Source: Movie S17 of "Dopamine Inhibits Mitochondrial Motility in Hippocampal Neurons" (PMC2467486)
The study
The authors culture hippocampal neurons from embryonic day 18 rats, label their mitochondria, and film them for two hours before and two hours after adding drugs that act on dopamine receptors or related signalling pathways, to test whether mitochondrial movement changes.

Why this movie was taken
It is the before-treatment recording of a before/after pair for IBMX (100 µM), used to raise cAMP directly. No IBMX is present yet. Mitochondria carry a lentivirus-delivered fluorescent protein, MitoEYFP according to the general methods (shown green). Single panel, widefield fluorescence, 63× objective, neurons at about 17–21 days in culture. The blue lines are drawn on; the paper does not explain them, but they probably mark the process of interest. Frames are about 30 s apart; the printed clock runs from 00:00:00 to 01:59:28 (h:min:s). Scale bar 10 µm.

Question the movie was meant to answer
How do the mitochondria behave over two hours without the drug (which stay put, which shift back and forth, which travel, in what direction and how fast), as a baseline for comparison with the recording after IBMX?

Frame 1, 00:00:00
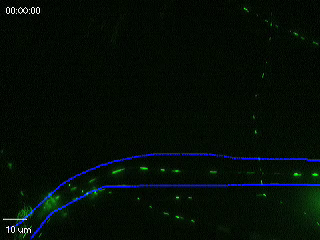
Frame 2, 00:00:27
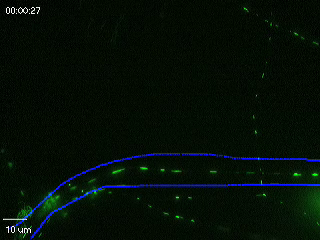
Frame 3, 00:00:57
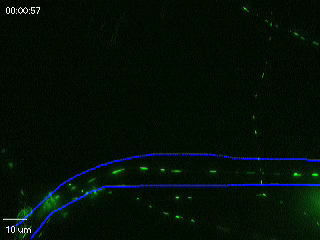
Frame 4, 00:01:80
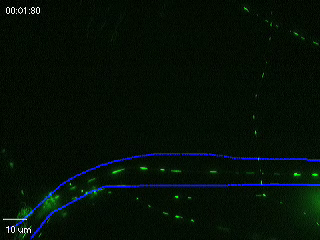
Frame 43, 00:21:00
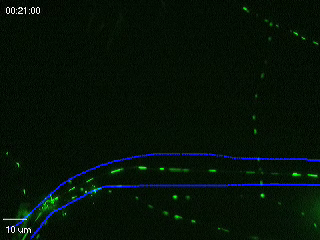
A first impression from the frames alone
Docked mitochondria in several neurites creep toward the bend, as if the neurites were being reeled in. Frames: the docked rods move about 2–3 µm toward the bend in two hours and nearly keep their order. The pair below slides about 5 µm the same way. An isolated mitochondrion beyond the bend creeps several µm down toward it from about frame 48. The distant upper neurite and the upper part of the crossing neurite shift about 1–2 µm the opposite way, and the far end of the outlined process moves sideways by roughly 1.5 µm (kymograph). Stage drift or simple field rotation should not give such unequal, opposed shifts. Established: docked mitochondria have been used as markers of bulk axonal movement. Inference: the crowded bend may be a centre of tension (a fascicle or cell body) that draws in attached neurites, so a very slow cytoskeletal flow underlies the fast motor traffic and would bias baseline motility scores.

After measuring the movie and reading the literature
Parked mitochondria ride on slowly sliding nerve fibres
In one two-hour film, 13 of 26 tracked mitochondria that mostly look parked were carried 1.4–6.6 µm toward the same bend, apparently because the nerve fibres holding them slid, and most of the motion turned around in the next film of the same field.

What cannot be tested comes first: there is no substrate marker, force reading, membrane label or vehicle control, so cause and mechanism stay open.

A parked mitochondrion is a landmark; if its axon slides, it slides too. In this baseline film, 13 of 26 tracked mitochondria moved more than 1 µm toward the crowded bend and one moved as far away. The 13 include all eight docked rods of the outlined axon (about 2.2 µm leftward), a pair in another process (4.5 µm) and two in the upper-left neurite (about 6.5 µm). The diagonal neurite only moved sideways, and the hub hardly moved. So several neurites creep that way, but not all.

A moving camera or changed magnification does not explain it: the best such fit leaves 1.27 µm, and jitter is at most 0.14 µm. The stretch from the second to the last rod kept its length, 69.7–70.3 µm, while moving about 2 µm. That fits an axon carried as a unit. Against this, five-minute steps are uncorrelated between rods (0.02), and the first rod drew 0.9 µm away from the second. The shared trend appears over longer steps: 77% leftward at five minutes, 92% at thirty.

'Reeled in' is thus partly supported. Lengthwise carriage is likely; the bend as puller is doubtful, and dragging by supporting cells remains possible.

In the next film, with IBMX, 16 of 17 tracks in the moving neurites turned back. Rods and pair returned only partly, 1.58 of 2.22 and 1.79 of 4.48 µm, the diagonal neurite fully, and the upper-left one did not. Distant references stayed within about 0.1 µm on average. IBMX is not shown to be the cause: in the dopamine pair, part of the axon and neighbouring objects also reversed after the drug step, while the upper axon did not. S7 and S9 showed only block shifts.

Could it bias scoring? In S17, 75% of 15-minute rod displacements exceed the paper's 0.2 µm stationary limit, and 3 of 8 rods exceed 2.5 µm over two hours. But 47% of reference displacements also exceed 0.2 µm, and this copy is down-sampled fourfold, so part is noise or drift. Fast speeds near 10 µm/min would be untouched.

The paper's opened text and figures do not report it. Bulk motion of docked mitochondria is known in growing neurites, and tension-driven axon rearrangement in networks. This is a new case, in one field, of a known kind.

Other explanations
1. Stage drift, rotation or magnification as sole cause: rejected by residuals. The roughly 1 µm late shift of the upper neurite may include drift. 3%.
2. Focus: early frames refocus, but rods move in all four half hours. 3%.
3. Glia or matrix dragging neurites: the shared upward part fits; the 4.9 µm lengthwise difference between close neurites argues against it for that part. No substrate label, not excluded. 25%, included in the 75% for carriage.
4. Separate slow motor creep of each mitochondrion: uncorrelated five-minute increments (0.02) and rodA–rodB growth of 0.9 µm speak for it; same sign in 8 of 8 rods and constant rodB–rodH length against. 12%.
5. What reverses the motion in S18: IBMX, or handling, osmolarity or temperature. The dopamine pair weakens an IBMX-specific cause: from S1 to S2, the three lower axon mitochondria (-7 then +9 to +12 px in x) and objects at right (about +11 then about -6 px) also reverse, though the upper axon keeps going left.

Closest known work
Nearest opened: PMC5544698 (passages): docked mitochondria and microtubules move in bulk with elongating neurites and retract in bulk after nocodazole. Same marker logic; growing chick and Aplysia neurites there. Left as new: one field of 17–21-day hippocampal culture where whole-neurite creep appears without induced growth or retraction, then partly reverses.
PMC5478281 (opened in passages): axon networks rearrange by tension-controlled zippering and a moving explant stretches axons; no mitochondria in the passages read.
PMC4179426 (opened in passages): reversible actomyosin retraction of hippocampal growth cones, faster and larger, cannabinoid-driven.
Abstract only: PMC3823856, PMC5660205 and PMC7105375.
Nothing on IBMX relaxing such sliding turned up in one search.

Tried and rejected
Shift, rigid, similarity, affine and quadratic models: none removes the motion. Shortening of the rods' segment in S17: not seen. In S18 rodB–rodH dipped from 70.1 to 68.9 µm and came back to 69.5–70.0, partly a rodH tracking jump. Upper-left debris as a substrate marker: steady within 1 px in S17 but drifts 2.6 px in S18, while neighbours stay put, so not trusted. Hub convergence as a rule: 13 of 26 only. IBMX specificity: weakened by S1/S2. cr6 and cr7 are bad tracks near the drawn lines, left out of S17 fits and counts; cr6 was included in the S18 model fit. First phase-correlation run failed.

